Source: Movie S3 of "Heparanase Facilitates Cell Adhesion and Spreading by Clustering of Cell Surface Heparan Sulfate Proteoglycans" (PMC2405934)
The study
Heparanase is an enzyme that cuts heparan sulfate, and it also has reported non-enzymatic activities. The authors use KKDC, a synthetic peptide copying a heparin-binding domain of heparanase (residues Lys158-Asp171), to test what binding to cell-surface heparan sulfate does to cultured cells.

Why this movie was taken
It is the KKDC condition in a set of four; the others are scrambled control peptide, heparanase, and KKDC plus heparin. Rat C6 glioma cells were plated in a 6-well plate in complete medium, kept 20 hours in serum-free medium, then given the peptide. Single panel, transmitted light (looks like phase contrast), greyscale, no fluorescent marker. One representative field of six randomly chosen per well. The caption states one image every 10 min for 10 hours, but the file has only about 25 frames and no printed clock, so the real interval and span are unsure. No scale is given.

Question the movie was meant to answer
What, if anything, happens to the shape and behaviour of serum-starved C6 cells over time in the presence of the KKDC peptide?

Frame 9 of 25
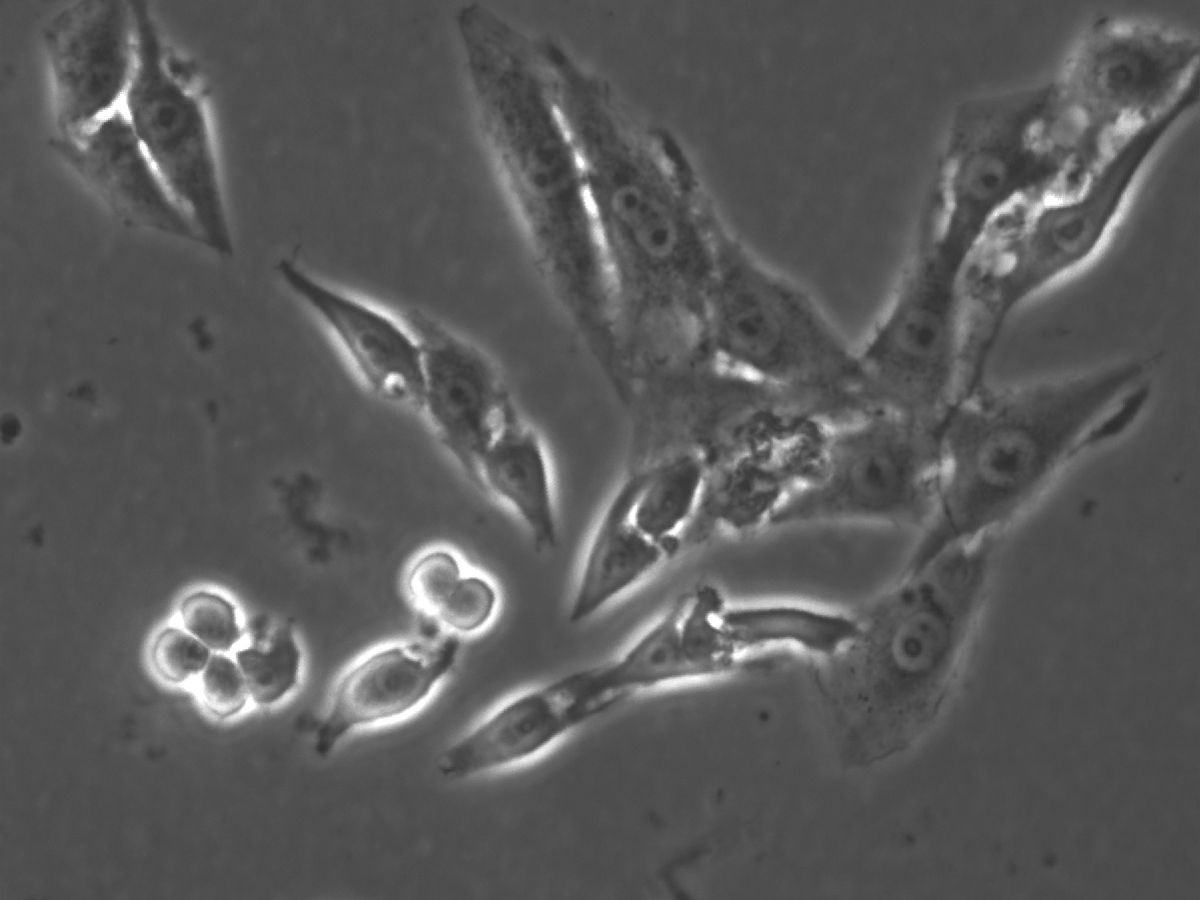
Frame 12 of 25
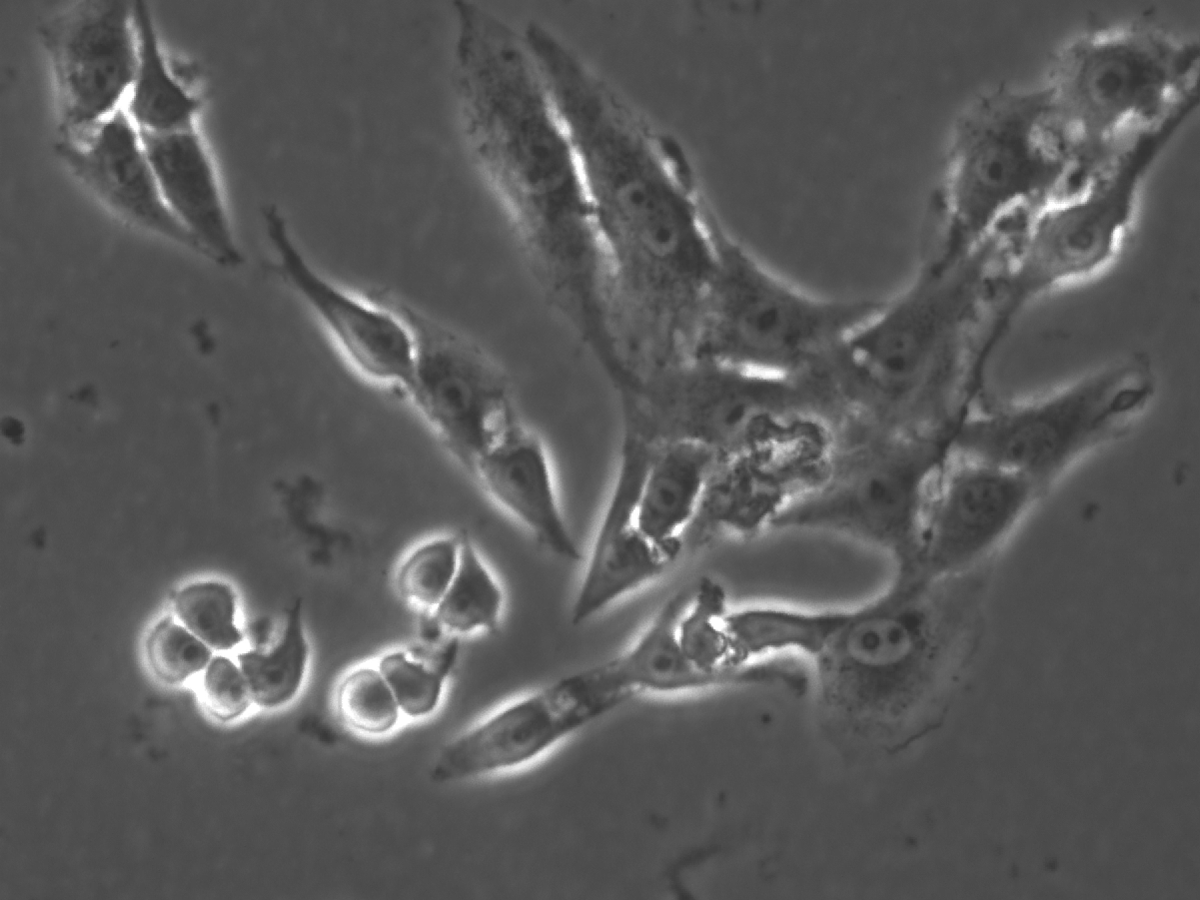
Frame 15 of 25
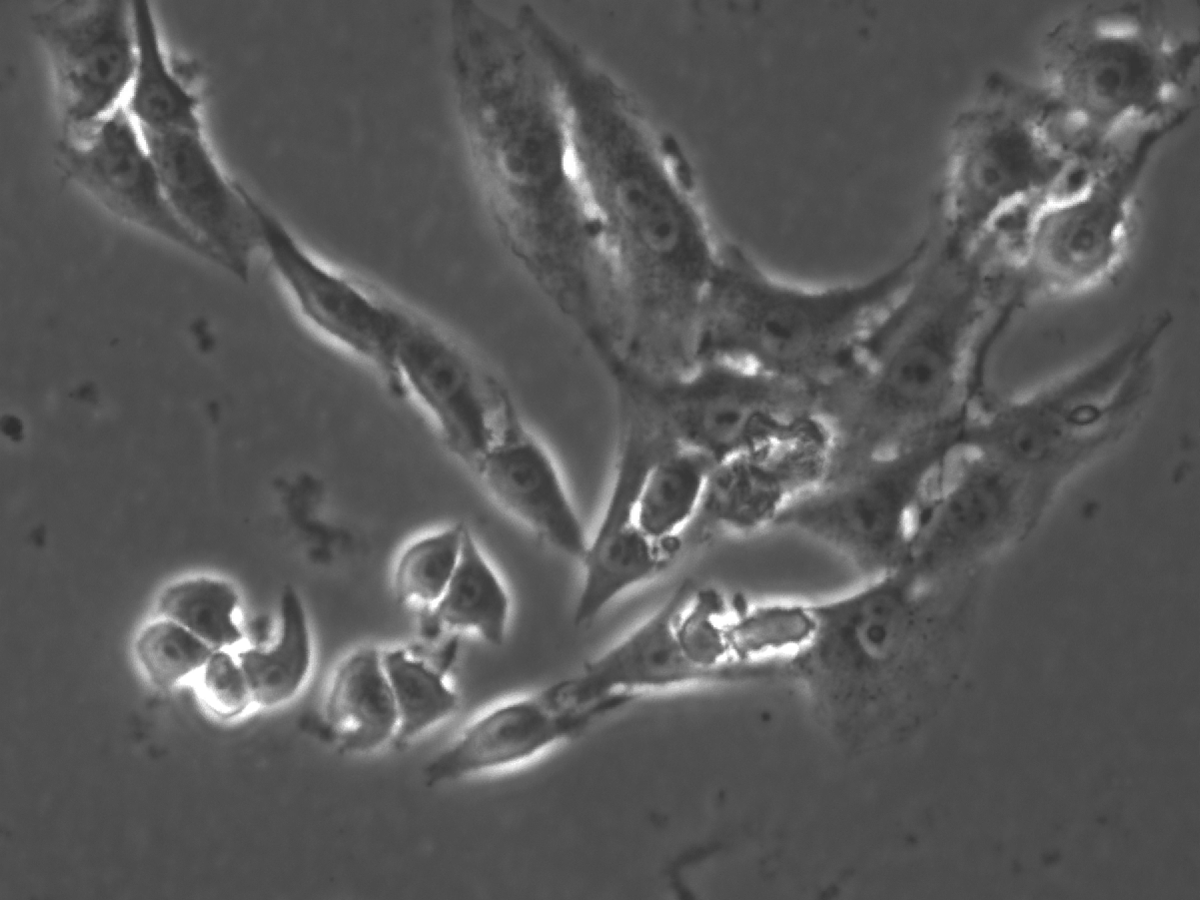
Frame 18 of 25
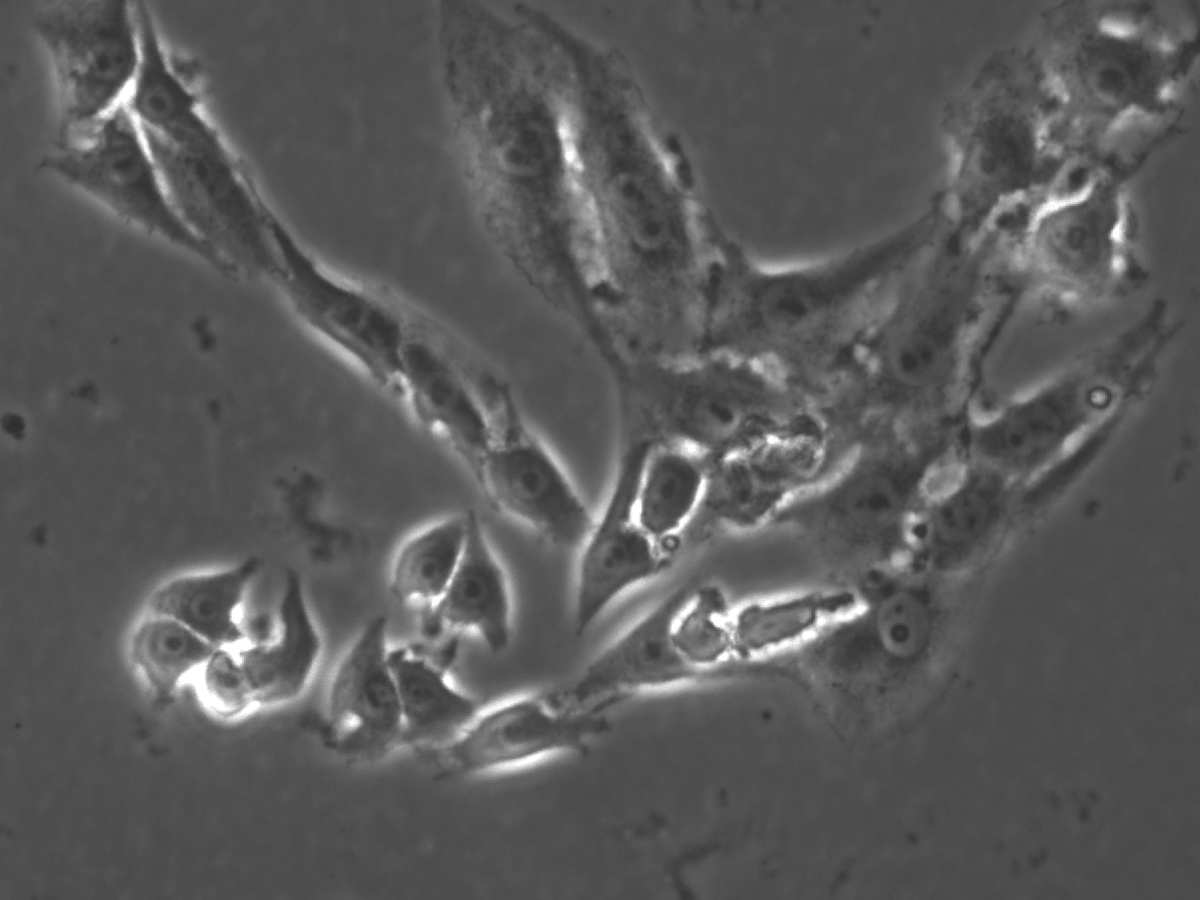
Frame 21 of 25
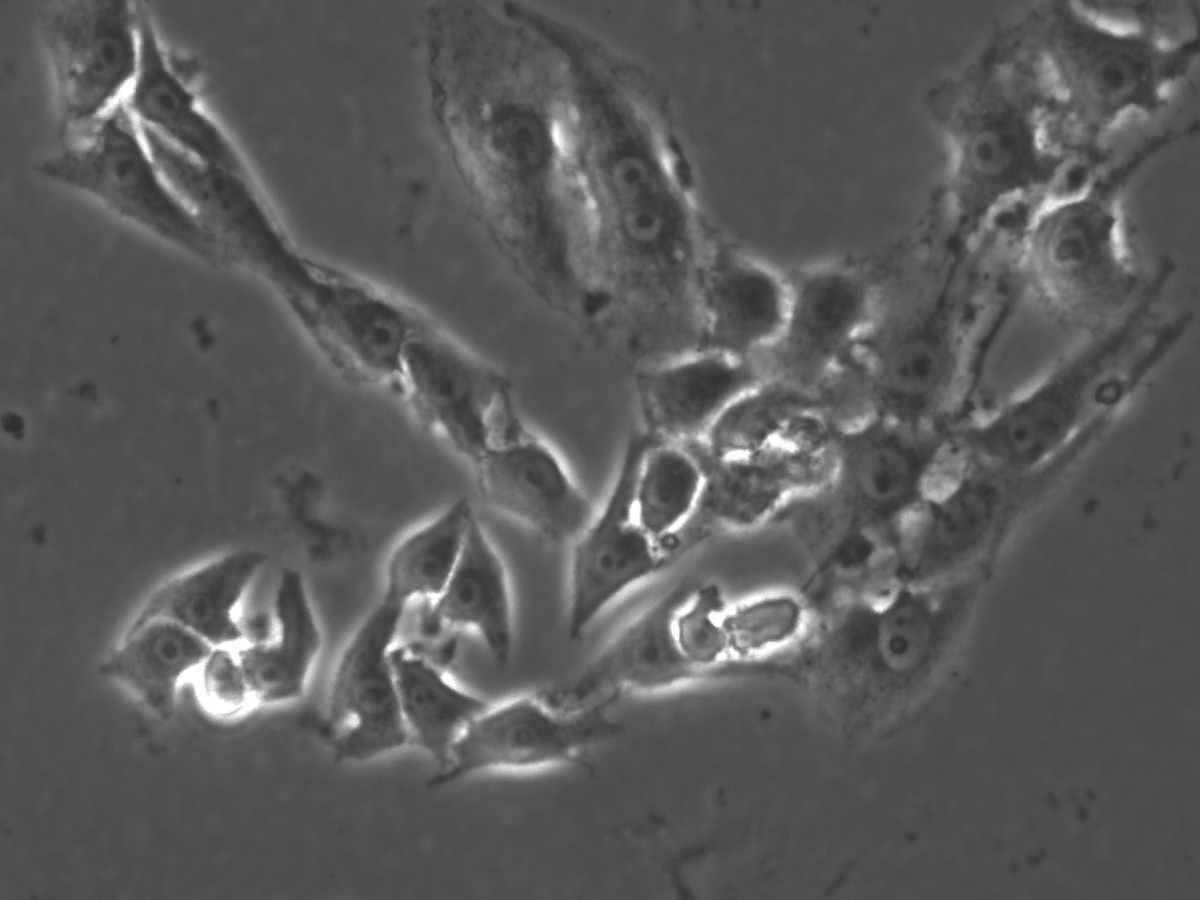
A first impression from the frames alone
Daughters return to the mother's spread state: flat mothers give quickly flattening daughters, compact mothers give daughters that stay compact. Frames: the flat cell seen at frame 9 is two round daughters at frame 10 and both are flat at frame 11. The flat triangular cell divides by frame 20 and its daughters have thinned by frames 22-23. In the same medium, the compact cell that divides at frame 9 gives daughters still thick at frames 12-15, and most of the quartet formed by frame 7 stays thick until about frame 18. All cells share the same KKDC, so respreading speed seems set by something local or inherited. Inference: candidates are matrix and retraction fibres left by the mother, retained integrin or syndecan adhesions, or neighbour contact. If the peptide works through existing matrix footprints, this could explain its uneven effect. Crowding is confounded with spread state here.

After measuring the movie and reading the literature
Flat mothers, flat daughters; compact daughters outgrow mothers
In one movie of glioma cells, two of three flat cells that divided had two flat daughters again within three frames, the known return to the mother's footprint, whereas daughters of compact cells flattened more slowly and, in both pairs that were traced, ended up covering more ground than their mother.

What failed comes first. The finding says daughters return to the mother's spread state. In both compact mothers I could trace, they do not: six frames after division the oval's daughters cover 2.03 times her area and the upper pair's 1.42 times, with footprint overlap of only 0.45. Nor is the flat case tied to the peptide: it occurs in S1, labelled scrambled control, which is pixel-identical to S4, labelled KKDC plus heparin. At least one label is wrong, so a proper control comparison is not available.

What holds is a difference in speed. Among mothers seen before division and followed for three frames, both daughters were flat within three frames in 2 of 3 flat mothers and 0 of 5 compact ones. The best flat case is intact at frame 9, two round cells at frame 10, and back at 104% of the mother's area at frame 13, covering 93% of her footprint. The triangular cell is alike by halo (8, 21, 11, 9%). The third flat mother, beside debris, yields at most one flat daughter. Compact mothers are slower: quartet and upper pair over many frames, one quartet cell bright to the end; a spindle returns first to thick spindles, then thins; the oval thins from frame 14 on.

Other movies: 1 of 1 followed flat mother in S1/S4 returns by frame 5-6. In S2 the one flat case is obscured by later divisions, and a round divider becomes angular but its halo rebounds.

Explanation. For the flat cases I favour footprint memory, about 80%. The return to the outline is seen in one traced pair; fibres, integrins, syndecans or matrix as the cause are untested. For compact cells, gradual spreading from a small start is enough: an undivided spindle also thins, and sisters can differ. All flat mothers lie in one cluster, so crowding, place and time remain confounded, and inherited adhesive state could still add to speed (about 25%).

Sources. The paper's C6 text and Fig. 3A report endpoint spreading, not division. PMC7614879, opened in passages, states and measures return to the mother's footprint and unequal sisters. What is left, that division may help compact cells flatten under KKDC, is weak (8%). The duplicated control movie is the most useful practical result.

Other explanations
1. Inherited adhesive state sets respreading speed. For: 2 of 3 flat fast, 0 of 5 compact as fast. Against: 2 of 2 traced compact pairs outgrow the mother; sisters differ in 2 pairs. About 25% as a contributor to speed; under 10% as 'returns to mother's state' for all cells.
2. Elapsed time with peptide. For: quartet (f6-7) slow, oval (f12) faster. Against: flat cell in S1/S4 fast at f3-5; one f1 daughter flat by f5-6. About 40% contributor.
3. Crowding or contact geometry. For: slow quartet is tightly packed; flat 3 sits against debris. Against: flat 1 and 2 also have neighbours. All flat mothers in the main movie lie in one cluster, so not separable; about 40% contributor.
4. KKDC acting through matrix footprints. Against as a needed cause: S1/S4. No test possible here; about 5%.
5. Optical artefact of phase halo. Against: traced areas agree. Under 5%. These are not exclusive.

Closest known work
PMC7614879, opened in passages: Ganguli et al. 2023. Same: says daughters respread along retraction fibres and re-occupy the mother's footprint, measures mother-daughter Jaccard overlap, and describes unequal sister respreading with Ras. Differs: MCF10A cells, Ras, no heparan sulfate ligand, no split into flat and compact mothers in the passages read. What is left as new: only that daughters of compact starved C6 cells outgrow the mother's footprint (2 of 2 traced), which is expected if the ligand makes cells spread.
Abstracts only, not opened: PMC10104879 (weak integrin adhesion and stronger cell-cell adhesion in mitosis), PMC6122981 and PMC9106588 (adhesion loss at mitotic entry), checks. Seven searches found no paper on KKDC or heparanase and post-mitotic respreading.

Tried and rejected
Tests the claim needs: (1) footprint overlap, run for 3 mothers, supports return in the 1 flat mother traced, against it in 2 of 2 compact. (2) Absence in control: ran, came out against KKDC specificity, and S1/S4 duplication removes the proper control. (3) Mother area against respreading time with neighbours controlled: not run, 8 mothers in one field. (4) Adhesion or fibronectin stain: not possible.
Whole-quartet halo (18 at f5, 24 at f10-16) rises partly because divisions add edges, so it is not a clock. S2 divider at threshold +30 hardly falls (55 at f10, 40 at f14, 52 at f18, 42 at f25). S2 undivided round cell falls slightly late (36-37 to 29). No minutes given: 25 frames against about 60 implied.

